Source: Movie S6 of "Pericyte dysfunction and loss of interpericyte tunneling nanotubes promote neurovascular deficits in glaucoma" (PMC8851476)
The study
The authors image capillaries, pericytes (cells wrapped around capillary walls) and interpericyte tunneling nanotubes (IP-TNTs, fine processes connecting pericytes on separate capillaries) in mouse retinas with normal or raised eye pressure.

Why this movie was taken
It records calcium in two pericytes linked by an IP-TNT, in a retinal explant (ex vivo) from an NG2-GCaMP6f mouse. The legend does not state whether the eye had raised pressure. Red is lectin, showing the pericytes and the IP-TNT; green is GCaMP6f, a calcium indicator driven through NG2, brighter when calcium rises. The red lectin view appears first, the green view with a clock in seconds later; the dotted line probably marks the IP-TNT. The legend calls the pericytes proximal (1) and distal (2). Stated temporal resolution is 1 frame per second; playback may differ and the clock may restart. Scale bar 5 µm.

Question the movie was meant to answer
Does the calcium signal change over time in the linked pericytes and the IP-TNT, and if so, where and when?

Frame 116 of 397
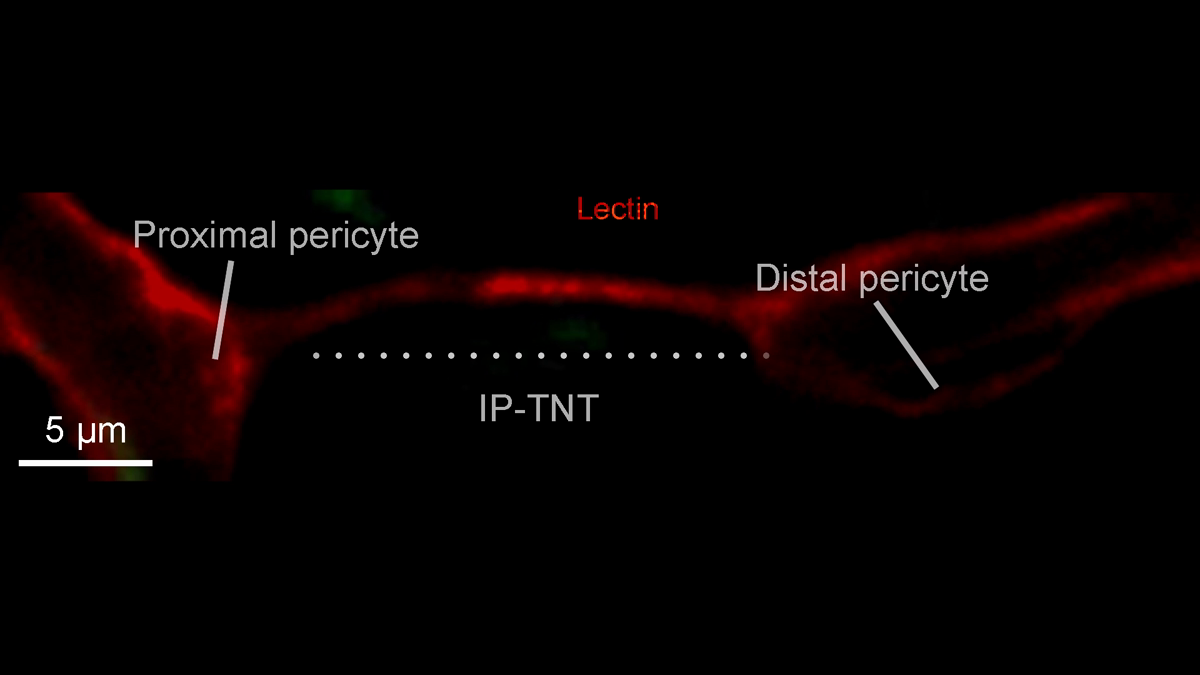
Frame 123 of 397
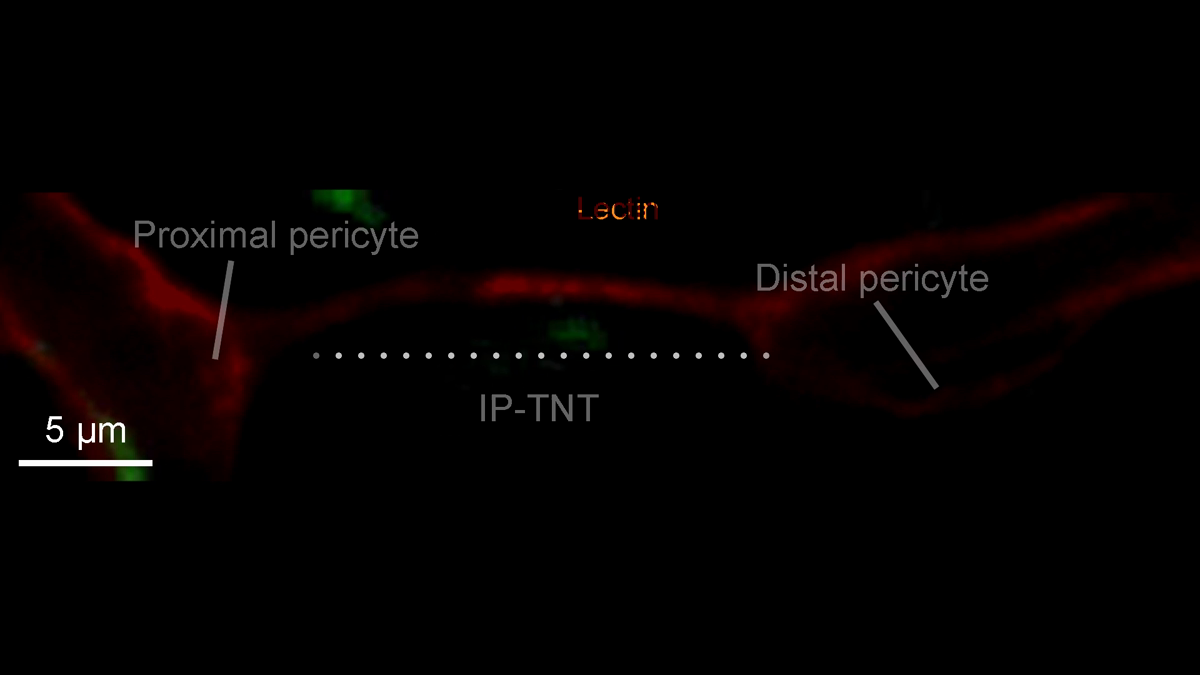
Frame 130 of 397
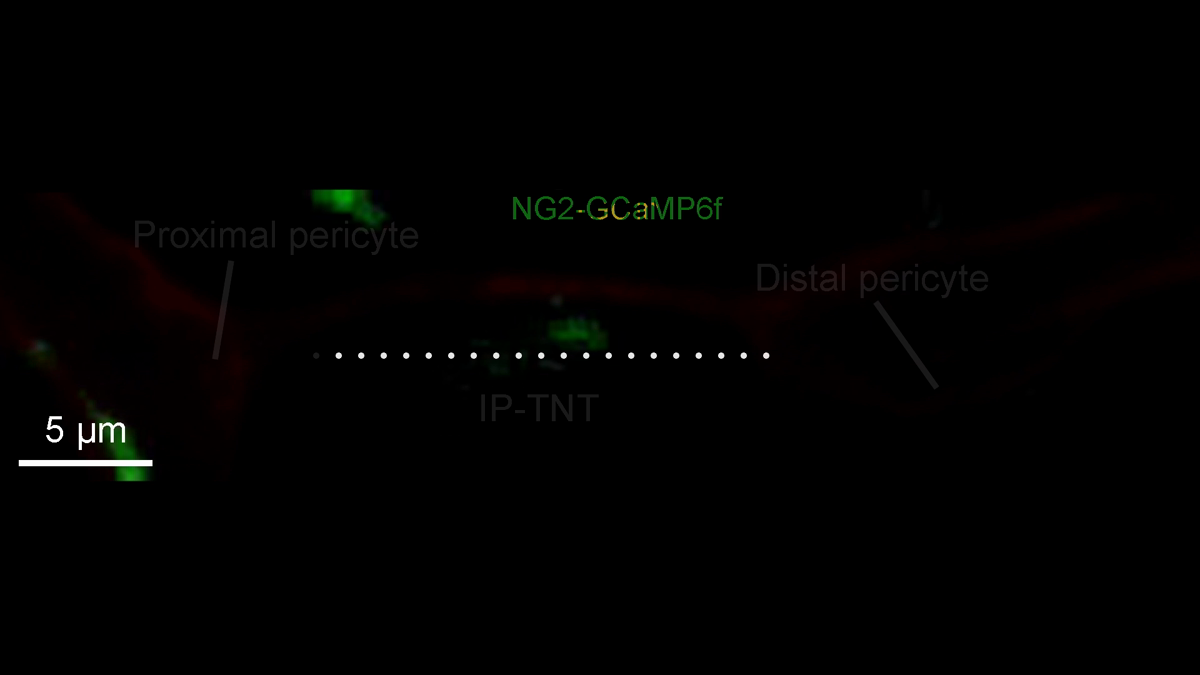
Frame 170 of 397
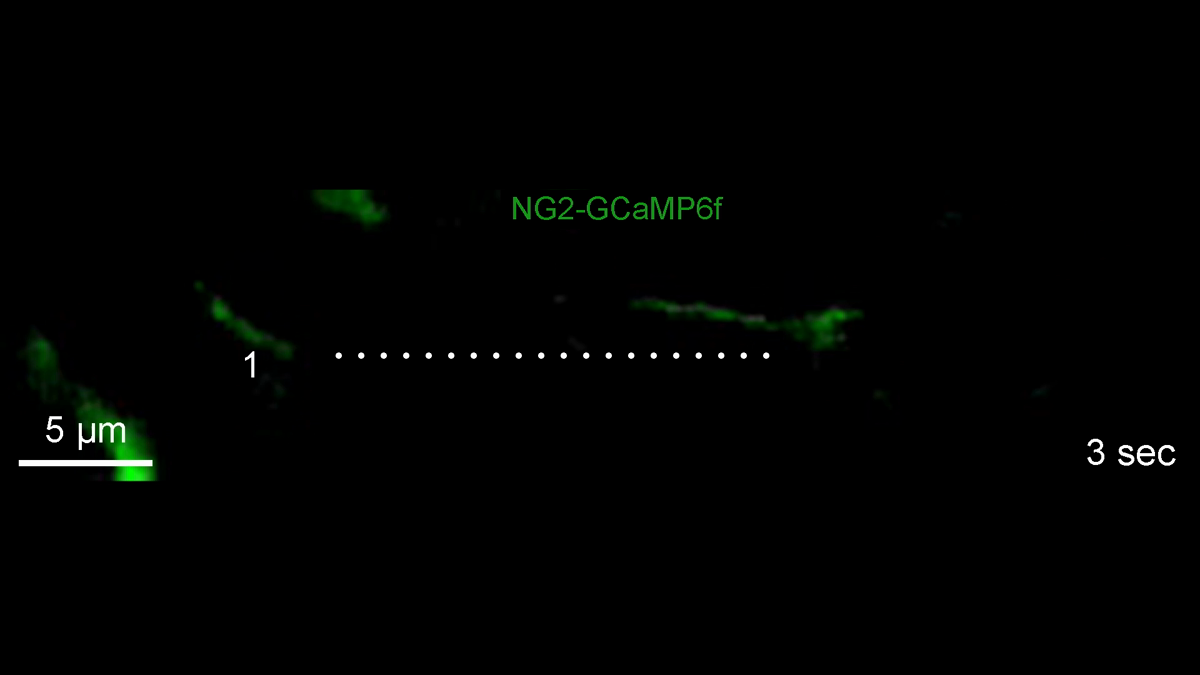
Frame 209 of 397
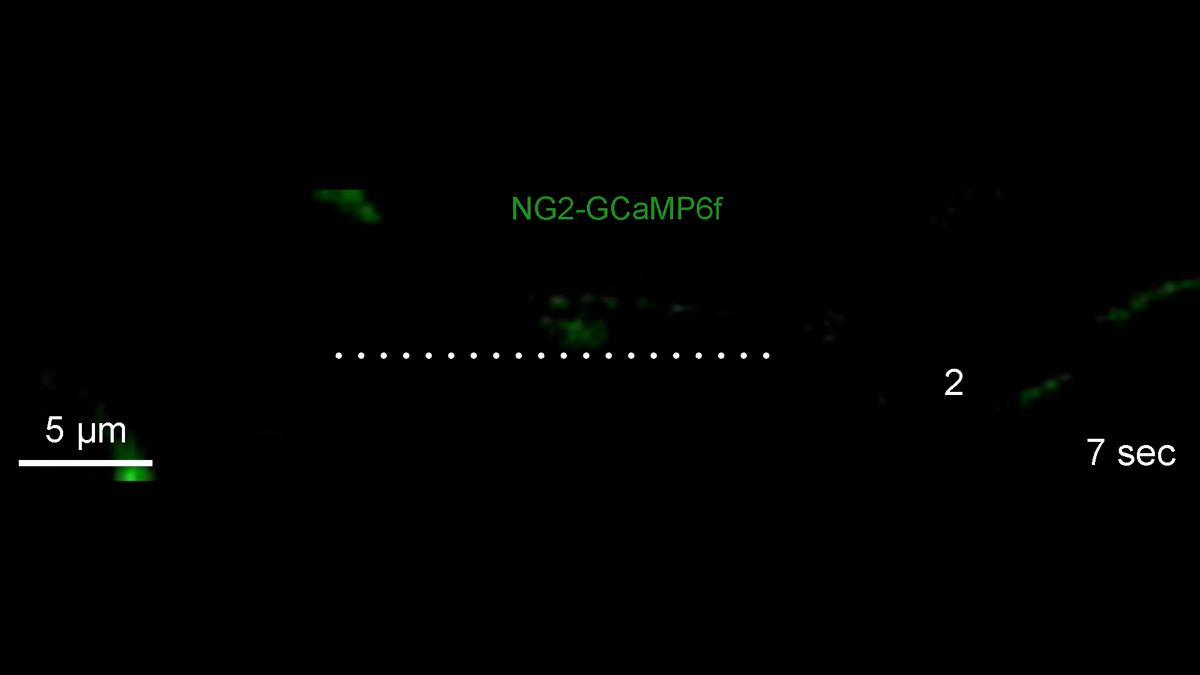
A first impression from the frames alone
Bridge calcium appears first near the distal contact, then extends back toward mid-bridge. Seen: at 2 s the proximal cell is lit and the bridge is dark. At 3 s the last 5-6 µm and the flare are lit, at 4 s the lit length reaches back to mid-bridge, and by 7 s mainly mid-bridge beads remain. A simple wave from the proximal cell should light the near half first. Inference: a weak or fast messenger, or depolarisation, may cross without visible calcium and trigger release or entry at the far end, which then spreads backward. Independent firing of the end-foot, a missed fast wave and uneven focus remain possible.

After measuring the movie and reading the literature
Nanotube calcium shows first at far end
In one nine-image recording of two linked retinal pericytes, the visible part of the thread between them lights first at its far end and about a second later at its middle, but the other two bridge movies do not show this backward order and its cause is untested.

A thin bridge can join a retinal pericyte to a pericyte on another capillary. Does calcium in this bridge appear first at the far contact and then spread back?

What the claim needs first: a repeat, unclipped images, depth control and faster sampling. Only the repeat could be tested, and it came out against: the backward order is in 1 of 3 bridge recordings, as one event. Cause and mechanism are untested.

In that one event the order is in the pixels. The proximal cell is lit at 1-2 s while nothing in the bridge passes the cut-off. At 3 s the far bridge and flare light. At 4 s the lit edge lies about 3.1 µm further back, and stays there. The far part later fades before the middle. A change of gain cannot do this, because the far part falls slightly as the middle rises from zero.

It is still one step between two frames, absent at a high threshold and partly present a frame earlier at a low one. A mid-bridge bead was faintly lit at 0 s. Background is exactly zero, so the images were clipped, and the near half is almost never visible: it cannot be said to have been skipped. The lit stretch ends near a lectin brightness step if the fitted offset is right.

Focus remains a rival. Timing drifts left to right across the field, including off the cell pair, and the colours are not offset equally. Against it, there is no sideways drift and the far bridge keeps its width at 3-5 s.

In S7 the bridge rises forward, with its far part last, although its flare brightens early while the soma is low. In S5 there is no clear order, but a hard cut-off there produces lit ends and a dark middle.

The paper prints this recording as Fig. 2H with arrowheads for movement between pericytes. Fig. 3 holds no bridge time course. The text leaves open whether calcium waves are involved. What is left as new is a one-second lag in one event.

Process-level calcium events and voltage crossing nanotubes are known. I favour a brighter or more responsive far stretch made conspicuous by clipping, perhaps with a small real lag. Unclipped volumes at 10 Hz with a reference dye would decide.

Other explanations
1. Focus tilt or tissue movement, about 22%. For: timing rises left to right across the field (Spearman 0.84 over 11 hand-drawn, non-independent regions); objects off the pair change too, with the left vessel wall peaking at 2-3 s, a top-right spot appearing only at 8 s, and a cluster beside mid-bridge vanishing at 2 s and returning at 7-8 s; offset differs across the field. Against: no sideways drift, far-bridge width constant at 3-5 s and left vessel shape stable (frame-to-frame correlation 0.96-1.00), and the bridge runs against the left-right order. Depth is untested.

2. Local end-foot event that really spreads back, about 12%. For: onset and decay order in 1 of 1 S6 event; an early flare rise in S7; process microdomains in other capillary pericytes. Against: 0 of 2 other movies show backward spread, and in S7 the far bridge next to the flare rises last; one step only.

3. Unseen signal from the proximal cell (voltage or messenger) triggers the far end, about 6%. For: proximal cell lit 2 s earlier; precedent in cultured cells. Against: no perturbation; S7 flare rises before the late soma burst; Fig. 2H shows a faint distal-cell segment at its 0 s.

4. Forward wave missed between frames, about 5%. For: forward order in the S7 bridge. Against: in S6 the middle lags the far end.

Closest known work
Nearest: PMC8851476 (source, opened). Same recording, in Fig. 2H. Left as new: only the one-step 3 to 4 s lag of mid-bridge behind the far end, in 1 event.

PMC3469499 (opened): nanotubes between cultured astrocytes and neurons carry depolarisation and calcium signals, with connexin 43 at the contact; it cites depolarisation opening low-voltage calcium channels in receivers. Same: possible far-end response. Differs: other cells, evoked, no backward spread in the passages read.

PMC8294852 (opened): brain capillary pericytes have asynchronous microdomain calcium signals along processes. Differs: cortex; bridging pericytes excluded.

PMC13250102 (opened): discusses the end-foot of these bridges as rich in gap junctions and mitochondria and a possible control point. Differs: no calcium order within the bridge in the passages read.

PMC11089000 (opened): astrocyte calcium can travel from distal processes to soma. Different cell.

PMC12321763 (opened): review; synchronised transients in bridged pericytes.

PMC10164186 (abstract only): calcium channels of brain pericytes. The 2020 Nature paper (source reference 15) was not found by search and not read.

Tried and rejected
Lectin ridge trace on wrong rows, redone. Top-spot boxes misplaced, redone. S7 boxes missed the bridge, redone, then redone with overlay pixels masked. Loops as independent repeats: rejected. Global gain or threshold change alone: rejected. Clipping alone: rejected, since it does not give the lag. Sideways drift: none found. S5 as support for an end-foot lead: rejected, order within noise. S7 as plain support for a forward wave from the soma: rejected, since its flare rises while the soma is low.

